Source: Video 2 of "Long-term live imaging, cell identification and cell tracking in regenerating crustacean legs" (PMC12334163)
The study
The authors develop a confocal method to film amputated legs of the crustacean Parhyale hawaiensis for many days at single-cell resolution, keeping light exposure low, so that cells can be tracked. The animal is not kept under anaesthesia; the leg's transparent cuticle is glued to a coverslip.

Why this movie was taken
It is one of two example recordings of a leg after amputation (dataset li36-t5). A T5 leg of a transgenic adult was cut at the distal end of the carpus, a leg segment. Nuclei carry H2B-mRFPruby (shown in grey), a histone-bound red fluorescent protein induced by heat shock; heat shocks may be repeated during filming to restore the signal. Single panel, maximum projection of z slices 3–15. Proximal is left; the amputation site is at the right of the frame. The clock gives hours post amputation (hpa), from 0 to 145. The frame interval of this file is not stated; stacks in the study were taken every 10–20 min. Scale bar 20 µm.

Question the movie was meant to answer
What do the cells and tissues inside the leg stump do after amputation, where, and when?

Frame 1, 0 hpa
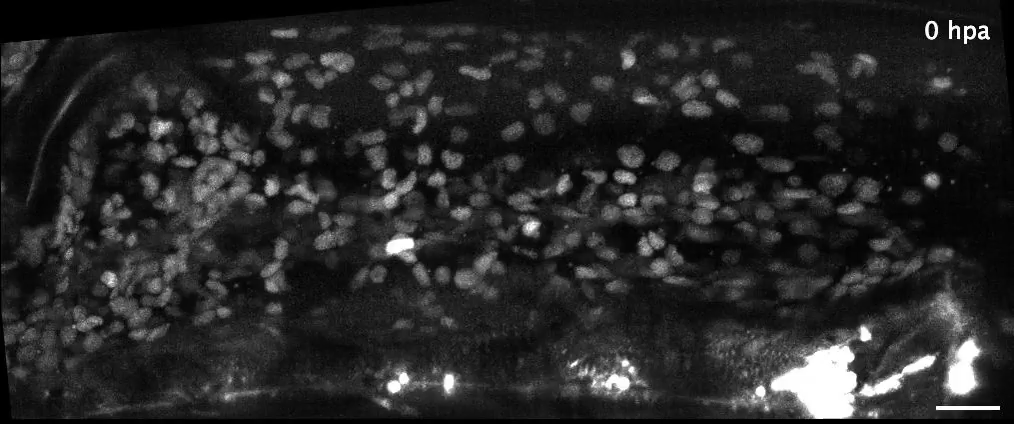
The system is the stump of an adult Parhyale walking leg, cut through the distal carpus. A rigid, transparent cuticle encloses a single-layered epidermis, and within it lie muscle, nerves and blood-borne hemocytes in an open, hemolymph-filled cavity. H2B-mRFPruby labels chromatin, so it reports nuclei, divisions and nuclear breakdown, but not cell type or cell borders. In other work on Parhyale, hemocytes help plug the wound and form a melanised scab, epidermis closes beneath it, and proliferating progenitors rebuild the leg inside the old cuticle until a molt releases it. The recording asks where and when the stump's cells migrate, divide, die or reorganise.

At 0 hpa the tissue still looks like an intact leg with an open end. Nuclei are crowded near the proximal joint and spaced out along the carpus; some are round or oval, while others are elongated along the leg and may belong to muscle, nerve or sheath cells. They thin out toward the cut, where no continuous wound epithelium or blastema is evident. A small, round, bright nucleus and nearby specks there could be a hemocyte, a damaged cell or debris. The saturated patches along one edge are probably autofluorescent cuticle or debris rather than nuclei.

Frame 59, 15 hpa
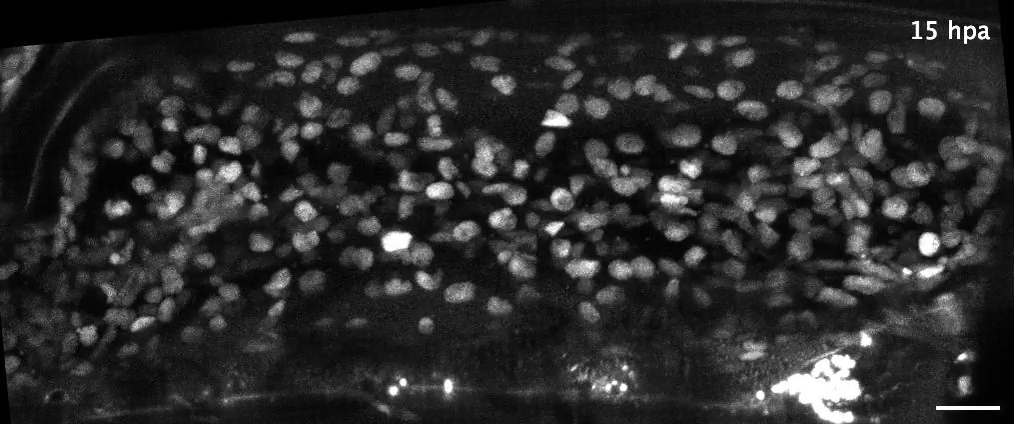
Cells have gathered at the wound much faster than division could supply them. By about 2–3 hpa the nearly empty distal end is packed with dim, overlapping nuclei. They are probably hemocytes carried in by hemolymph and sticking to the cut as a plug, as labelled hemocytes do in other Parhyale legs (PMC5079749), perhaps joined by displaced stump tissue; H2B alone cannot separate these.

From about 7 hpa the change is slower. The crowd resolves into more distinct nuclei, with elongated ones lined up along the wound's lower side, and by 15 hpa a faint curved row borders the distal end. This suggests epidermal cells moving under the plug, but a closed epithelium is not proven. Nuclei in the middle and distal carpus drift distally on average by about 5–10 µm, though a very bright mid-carpus nucleus hardly moves, so the tissue did not slide as a block.

One round, very bright nucleus lies near the wound at 15 hpa. A similar nucleus sat almost 30 µm away one time point before it arrived, so it is probably a fast-moving hemocyte or phagocyte rather than a dying or dividing cell. Small bright specks beside a flattened nucleus nearby may be early fragments of a dying cell. General brightening probably reflects H2B-mRFPruby accumulating after heat shock.

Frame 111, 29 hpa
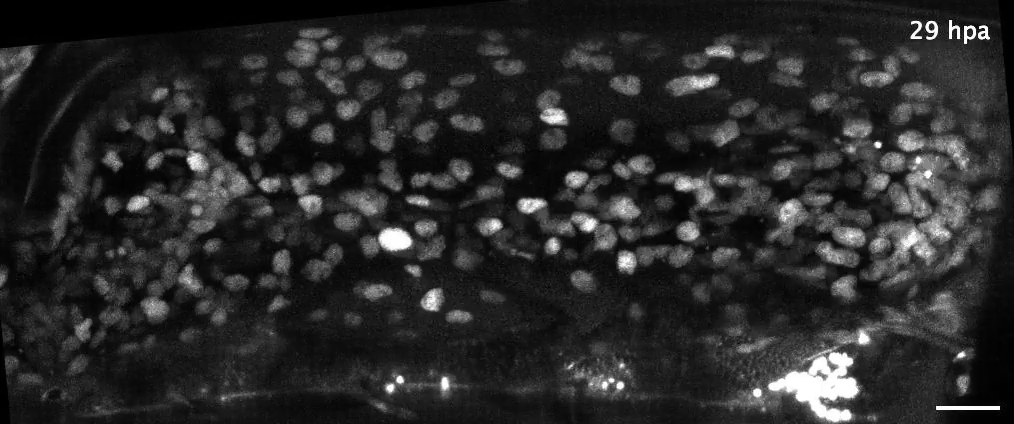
The stump is clearing dying cells while the living ones keep packing against the wound. The round, bright nucleus from 15 hpa is not one of the dying: it can be followed leaving the wound by about 20 µm per time point until 16 hpa, still compact and whole, as a mobile hemocyte or phagocyte would. Separately, small bright specks already present beside a flattened nucleus enlarge by 16 hpa into a cluster of intensely bright bodies that breaks up further by 18 hpa, fitting apoptotic chromatin condensation and fragmentation. Similar fragments keep appearing and vanishing among the distal nuclei through 29 hpa, some pressed against intact nuclei, so neighbouring cells or phagocytes are probably engulfing them.

Meanwhile the distal nuclei form a denser, overlapping curved mass, most obvious after about 24 hpa, while the mid-carpus grows sparser. Nuclei in the middle and distal carpus drift roughly 15 µm toward the cut over this interval, whereas those near the proximal joint hardly move, so slow distalward migration supplies much of the crowd. The very bright mid-carpus nucleus still stays put, so movement remains selective. No clear chromosome separation is visible, so the crowd need not reflect division, and whether it includes a closed wound epithelium remains unresolved.

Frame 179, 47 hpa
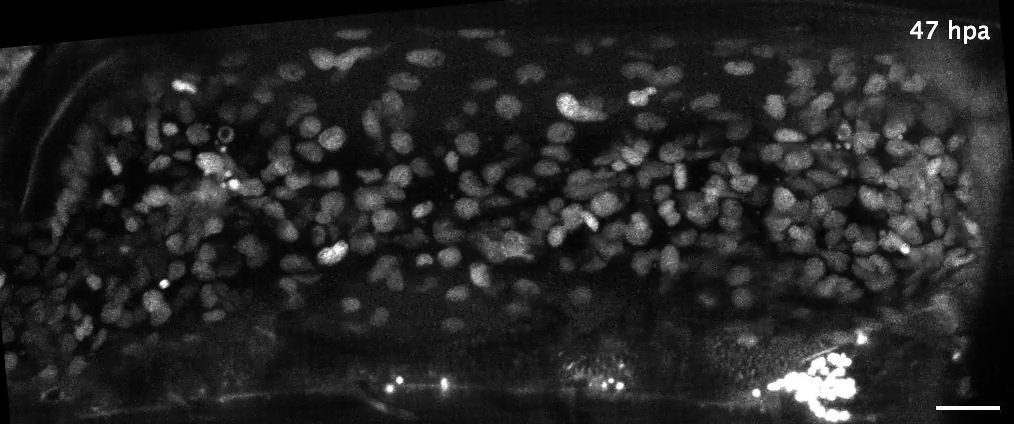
The stump has started to divide, and the clearest case is well away from the wound. The very bright mid-carpus nucleus that never migrated rounds up by 35 hpa and turns ragged at 38 hpa, as chromosomes do when they condense. By 38.5 hpa two compact, bright bodies lie about 13 µm apart in its place, and by 41 hpa they have swelled into a slightly dimmer, nucleus-like pair. This is mitosis, with the labelled histone shared between daughters; fragmentation would not normally leave two similar nuclei that then relax.

The rest of the carpus keeps migrating and then stops. Nuclei in the middle and distal carpus drift another 10–20 µm toward the wound until about 41 hpa, after which the net movement stalls. Distal crowding peaks around 32–35 hpa, then loosens as nuclei become more evenly spread, so cells have probably rearranged within the crowd; one division cannot explain it.

Cell death continues. Bright fragments come and go near the wound, and from about 38 hpa they also appear near the proximal joint. Small ring-shaped bodies in both regions at 47 hpa could be dying nuclei or engulfed remains. Overall dimming probably reflects H2B-mRFPruby loss or bleaching, not nuclear loss.

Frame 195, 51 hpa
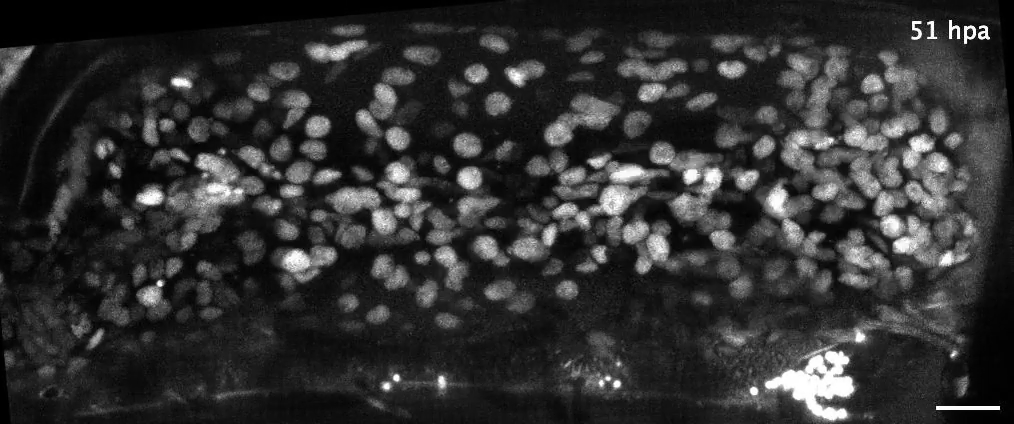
The stump holds its overall layout, but not all of its cells move alike. Many large, round nuclei along the carpus keep nearly the same neighbours from 47 to 51 hpa, probably because they sit in an organised sheet such as epidermis. Among them, some compact or elongated, bright nuclei appear, shift or vanish within about an hour. These may be wandering hemocytes, though H2B cannot identify them, and movement in depth or gaps between time points could look the same.

At the wound, hazy overlapping nuclei resolve into more distinct, closely packed round ones, without a clear net influx. I see no convincing chromosome separation, so this interval adds no evidence for more division. The ring-shaped bodies near the proximal joint and wound are gone by about 49 hpa, which fits dying nuclei or engulfed remains being cleared.

Most nuclei brighten steadily and together, probably as new H2B-mRFPruby accumulates after another heat shock, supporting reporter loss as the cause of the earlier dimming.

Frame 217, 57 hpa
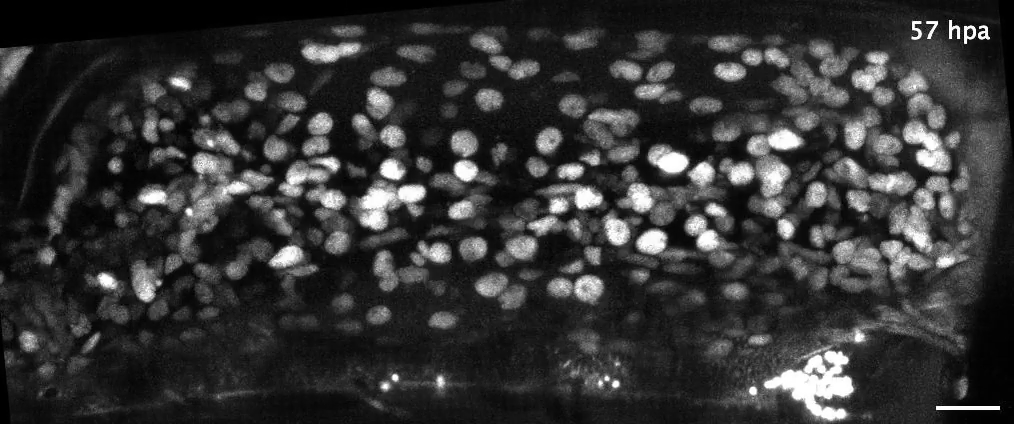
The carpus has begun to divide repeatedly, with at least three mitoses within about two hours, all away from the wound surface. At 54 hpa a bright plate set across the leg replaces a large, round nucleus in the distal half and by the next time point has become two nuclei. A large, bright oval nucleus nearby, identifiable since 51 hpa, turns ragged at 55 hpa, forms a plate, and by 55.7 hpa is two compact bodies about 12 µm apart, roughly along the leg's length, which then relax. Beside it, two parallel bars fit a third cell in anaphase at 55.4 hpa. Plate, separation and relaxation within an hour exclude apoptotic breakup. In other Parhyale legs a quiet phase also gives way abruptly to a burst of division (PMC5079749). H2B cannot say whether these daughters are epidermal or internal progenitors.

At the wound, the crowd keeps loosening. Round nuclei now follow the curved distal border, with dark gaps behind them, suggesting that cells are sorting into a surface layer, probably wound epidermis, and deeper tissue. Many nuclei along the upper carpus keep their neighbours, while other very bright ones change position or appear nearby, perhaps mobile cells or cells entering the imaged depth.

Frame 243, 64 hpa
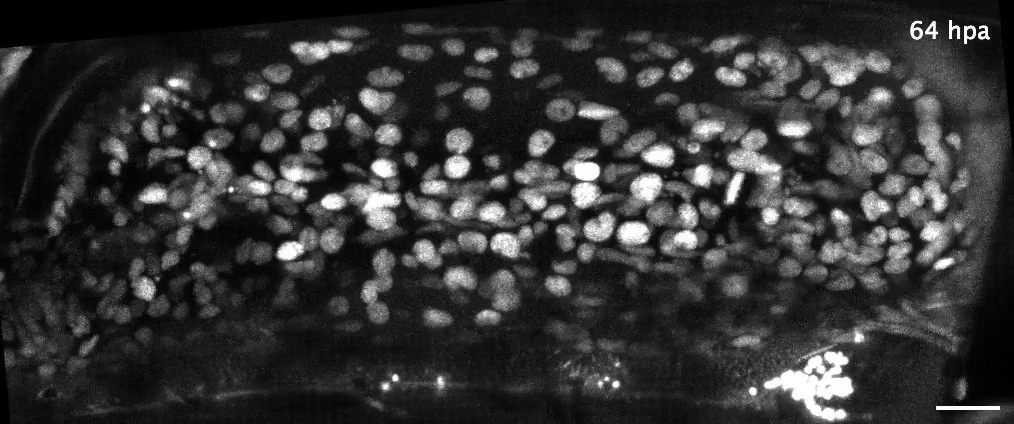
Cell division has picked up in the carpus, and whole mitoses are now caught from plate to daughters. In the lower carpus a round nucleus condenses into a tilted plate at 60 hpa, and another becomes a plate at 62.4 hpa, two ragged parallel bars about 9 µm apart at 62.6 hpa and a pair of small nuclei at 63 hpa. In the distal half, a very bright oval nucleus drifts about 20 µm toward the wound by 60 hpa and back by 62 hpa, then forms a plate across the leg at 63.4 hpa and two compact bodies about 15 µm apart by 63.7 hpa. In the mid-carpus, two short bars about 11 µm apart replace a bright elongated nucleus at 63 hpa, fitting anaphase along the leg axis. Another narrow plate appears nearer the wound at 64 hpa, well away from those daughters, so it belongs to another cell. Because the drifting nucleus divided, mobile cells also proliferate, though H2B cannot name their type.

Death continues, with small rings and fragments near the proximal joint and among distal nuclei. Nuclei along the distal border form a clearer row, strengthening the case for a wound epithelium separate from deeper cells.

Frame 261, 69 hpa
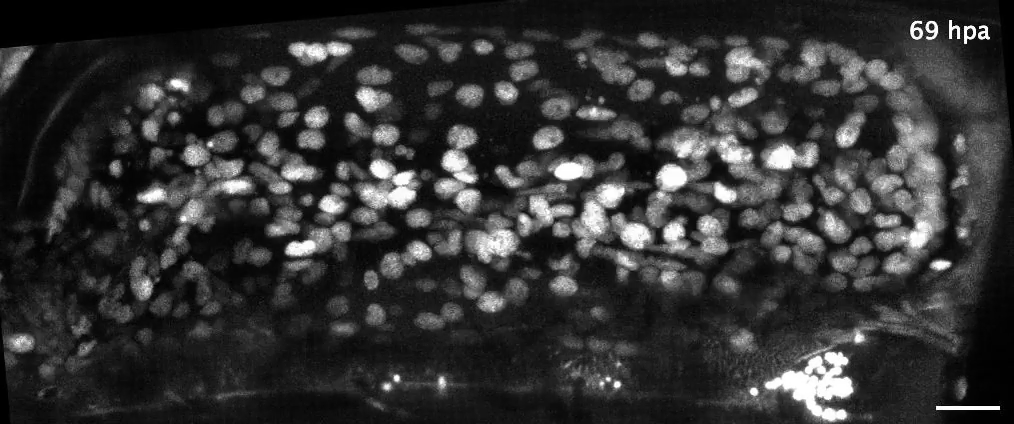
The distal cells have organised into a continuous cap, the best evidence so far that a wound epithelium has closed the stump. The row seen at 64 hpa tightens from about 66 to 67 hpa, and by 69 hpa a smooth, curved band of closely packed nuclei borders the end. A thin dark gap now separates it from a few small nuclei in the hazy material at the cut. The epithelium is probably pulling free of the scab, stranding plug cells, perhaps hemocytes, outside. H2B shows neither cell contacts nor scab, so the detachment is inferred.

Proliferation continues deeper in the carpus. At 67 hpa two short, intensely bright bars lie about 12 µm apart along the leg axis in the lower mid-carpus, fitting late anaphase. The narrow plate near the wound is gone by 65 hpa, but crowding prevents me from tracing its daughters.

Small bright fragments still appear among upper distal nuclei, so cell death persists alongside division.

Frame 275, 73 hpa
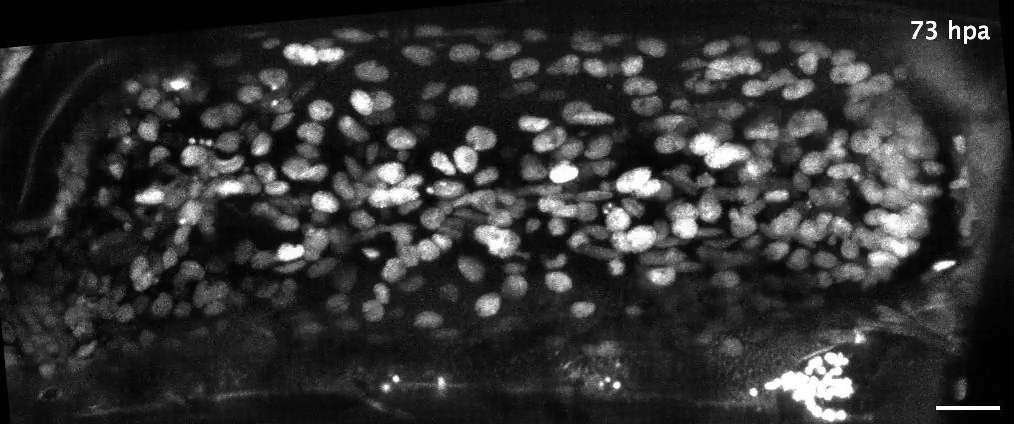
The new cap is pulling away from the cut, which strengthens the case that a coherent wound epithelium has freed itself from the scab. Its distal border retreats about 5 µm into the stump between 69 and 73 hpa, widening the dark gap, while the small stranded nuclei outside stay in place. The cap also broadens from a neat row into a hazy, overlapping zone several nuclei deep, mostly by 72 hpa. The sheet has probably contracted or tilted so that more of it is seen face-on; cells joining from behind could add to it, but the change is too fast to be mainly division.

Deeper in the distal carpus, very bright nuclei change shape and neighbours within an hour, while many upper nuclei move little, so mobile and anchored populations still coexist. One nucleus compacts around 70 hpa and shifts toward the lower side, but I see no convincing chromosome separation. Tiny bright fragments appear beside a nucleus there and near the proximal joint from about 72 hpa, suggesting ongoing cell death and probably clearance.

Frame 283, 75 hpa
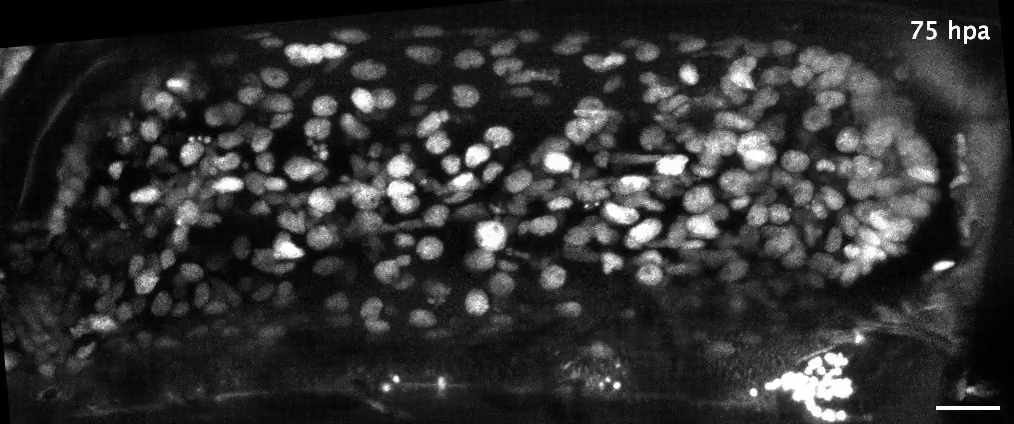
The wound epithelium is reshaping rather than simply backing away from the scab. Its lower corner draws several micrometres further into the stump, enlarging the dark gap there, while the middle of its border holds its position and more overlapping nuclei gather along its upper shoulder. This uneven movement fits a coherent sheet contracting or tilting as it rounds off the end; some cells may also be joining from behind. The stranded nuclei outside stay put, supporting detachment.

Inside the distal carpus, two overlapping bright nuclei come apart to about 12 µm while staying oval and textured, so they are probably sliding past each other rather than dividing. A neighbouring bright group spreads toward the wound. In the mid-carpus, a large, bright nucleus rounds up by 75 hpa and may be preparing for mitosis, but no plate or separating chromosomes are visible.

Tiny fragments persist near the proximal joint and in the distal carpus, with others appearing between, so cell death probably continues during this rearrangement.

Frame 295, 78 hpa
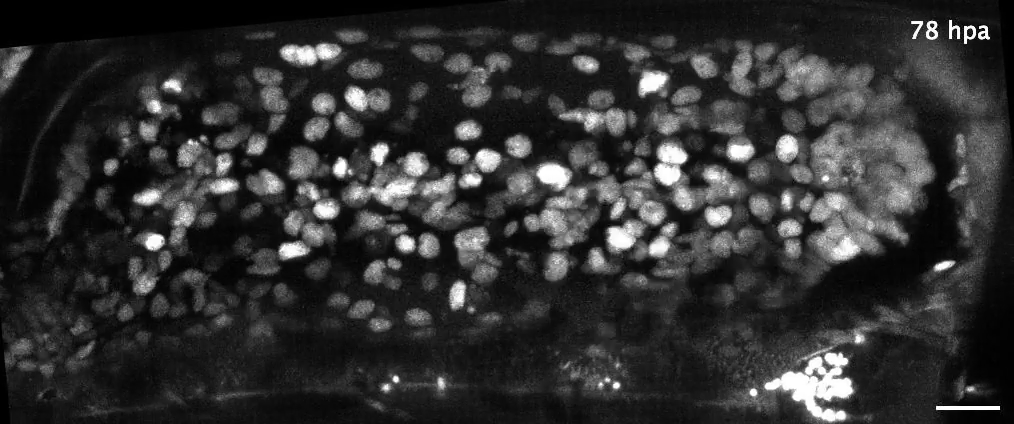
The wound epithelium is changing from a curved band into a thick, dome-shaped tip, so the cap is remodelling rather than only retreating. Around 76–77 hpa many of its nuclei become elongated and stand side by side at right angles to the border, as in a crowded columnar sheet. By 78 hpa they overlap in a broad, hazy swirl around a small darker centre with a few specks. The cap has probably tilted or bulged so that its tip is seen face-on; the specks could be engulfed remains. Its lower corner draws further from the old cuticle, while the stranded nuclei outside stay put.

Behind the cap, nuclei crowd into a central band from about 77 hpa, with sparser tissue above, as bright cells keep changing neighbours around anchored ones. This suggests internal rearrangement, or a shift in depth. The rounded mid-carpus nucleus becomes irregular and is replaced by dimmer nuclei from about 76 hpa, but no plate or daughter pair is clear, so its mitosis remains unproven. Fragments near the distal carpus disappear, consistent with clearance.

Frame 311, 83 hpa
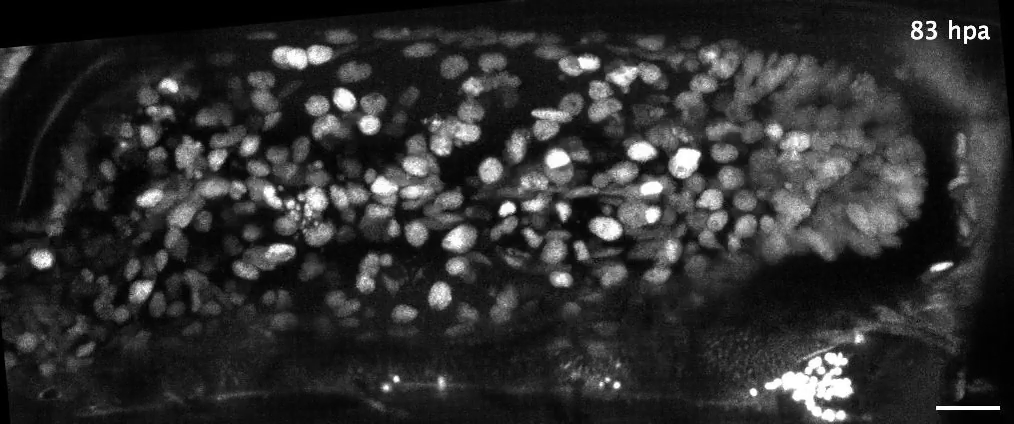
The wound epithelium is settling into a thick, columnar dome. From 79 to 82 hpa its elongated nuclei fan out side by side at right angles to the border, so the swirl at 78 hpa was probably this layer seen end-on. By 83 hpa the cap reaches further back into the carpus while its tip has barely moved, and the gap beneath has lengthened; the sheet may be thickening, tilting or recruiting cells. Two short, bright bars at its distal edge at 82 hpa suggest mitosis in the epithelium itself, but no daughters can be traced.

Behind the cap, thin nuclei lie along the leg axis from about 81 hpa, perhaps nerve, muscle or migrating cells. Very bright nuclei move together and overlap without dividing. Two compact bodies about 8 µm apart there at 83 hpa could be separating chromosomes, though they are unequal. A new cluster of bright, round fragments in the proximal mid-carpus fits apoptotic breakup, perhaps with engulfment, so death continues far from the wound.

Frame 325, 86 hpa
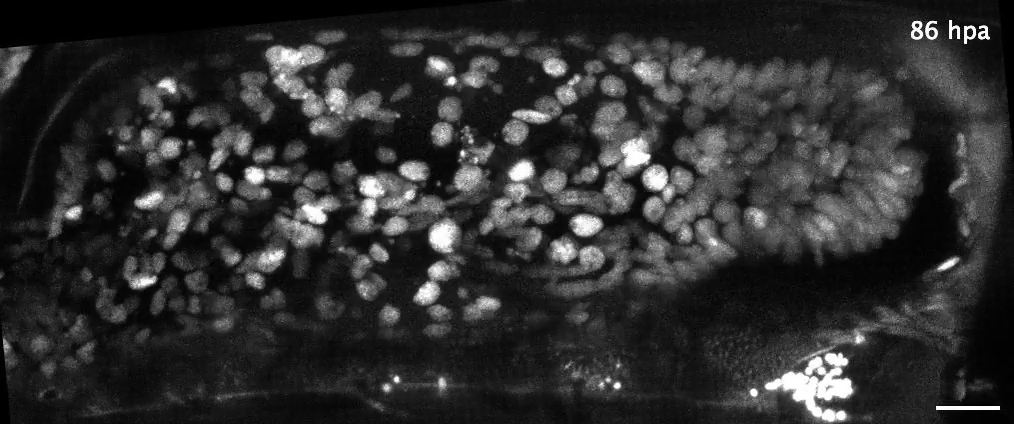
The cap is lengthening proximally because the stump behind it has begun to draw back. From 83 to 86 hpa nuclei in the distal carpus shift roughly 10 µm toward the body while the tip barely moves, and the palisade of side-by-side nuclei now lines both flanks further proximally. In other Parhyale legs the epidermis likewise detaches and the proximal tissue retracts, making room for growth (PMC5079749). Curved rows of elongated nuclei lead into the cap's lower corner, so neighbouring cells are probably aligning with or joining the sheet, though tilting could also bring more of it into view.

Behind the cap, apoptosis is visible in sequence: a mid-carpus nucleus condenses at 84 hpa, becomes a cluster of specks by 85 hpa, and scatters beside an intact nucleus by 86 hpa. The proximal fragments seen at 83 hpa largely vanish by 85 hpa, suggesting rapid clearance, probably by engulfment.

One very bright nucleus stretches into a teardrop around 84 hpa and rounds up by 85 hpa, as if its cell had squeezed through a tight space. Of the two compact bodies at 83 hpa, one becomes a narrow bar, possibly a metaphase plate, then disappears; no daughters emerge, which weakens the separating-chromosome reading.

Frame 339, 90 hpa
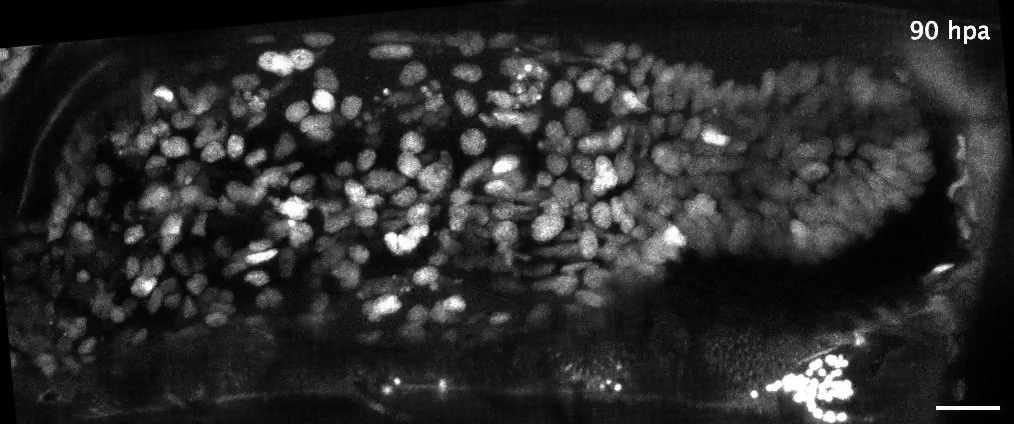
The wound epithelium is dividing while the stump behind it draws back, and the cap now narrows at its base like a bud. At 87 hpa a plate stands at right angles to the cap's upper surface, and by 87.4 hpa two nuclei about 10 µm apart flank its place: a cell has divided within the plane of the sheet. Two parallel bars about 8 µm apart inside the cap at 87 hpa fit anaphase, as does a thin pair at its base at 89 hpa. The plate juts toward the old cuticle, as expected if these crowded columnar cells round up at their apical face to divide, as in other pseudostratified epithelia.

Nuclei behind the cap shift another 10 µm or so proximally, the lower cleft reaches about 15 µm further back, and a shallow dip forms along the upper flank from about 89 hpa, while the tip advances only slightly. The sheet is probably detaching and folding; this could be early shaping of a new leg part, but no segment boundary is proven.

A very bright nucleus at the rear of the cap is stretched along the leg at 88–89 hpa, then shortens by 90 hpa. With no daughters, a cell squeezing through crowded tissue fits better than mitosis. In the mid-carpus, a large bright nucleus moves proximally and flattens, as a mobile cell would. Apoptotic specks there largely clear by 88–89 hpa, while a new cluster appears in the upper distal carpus.

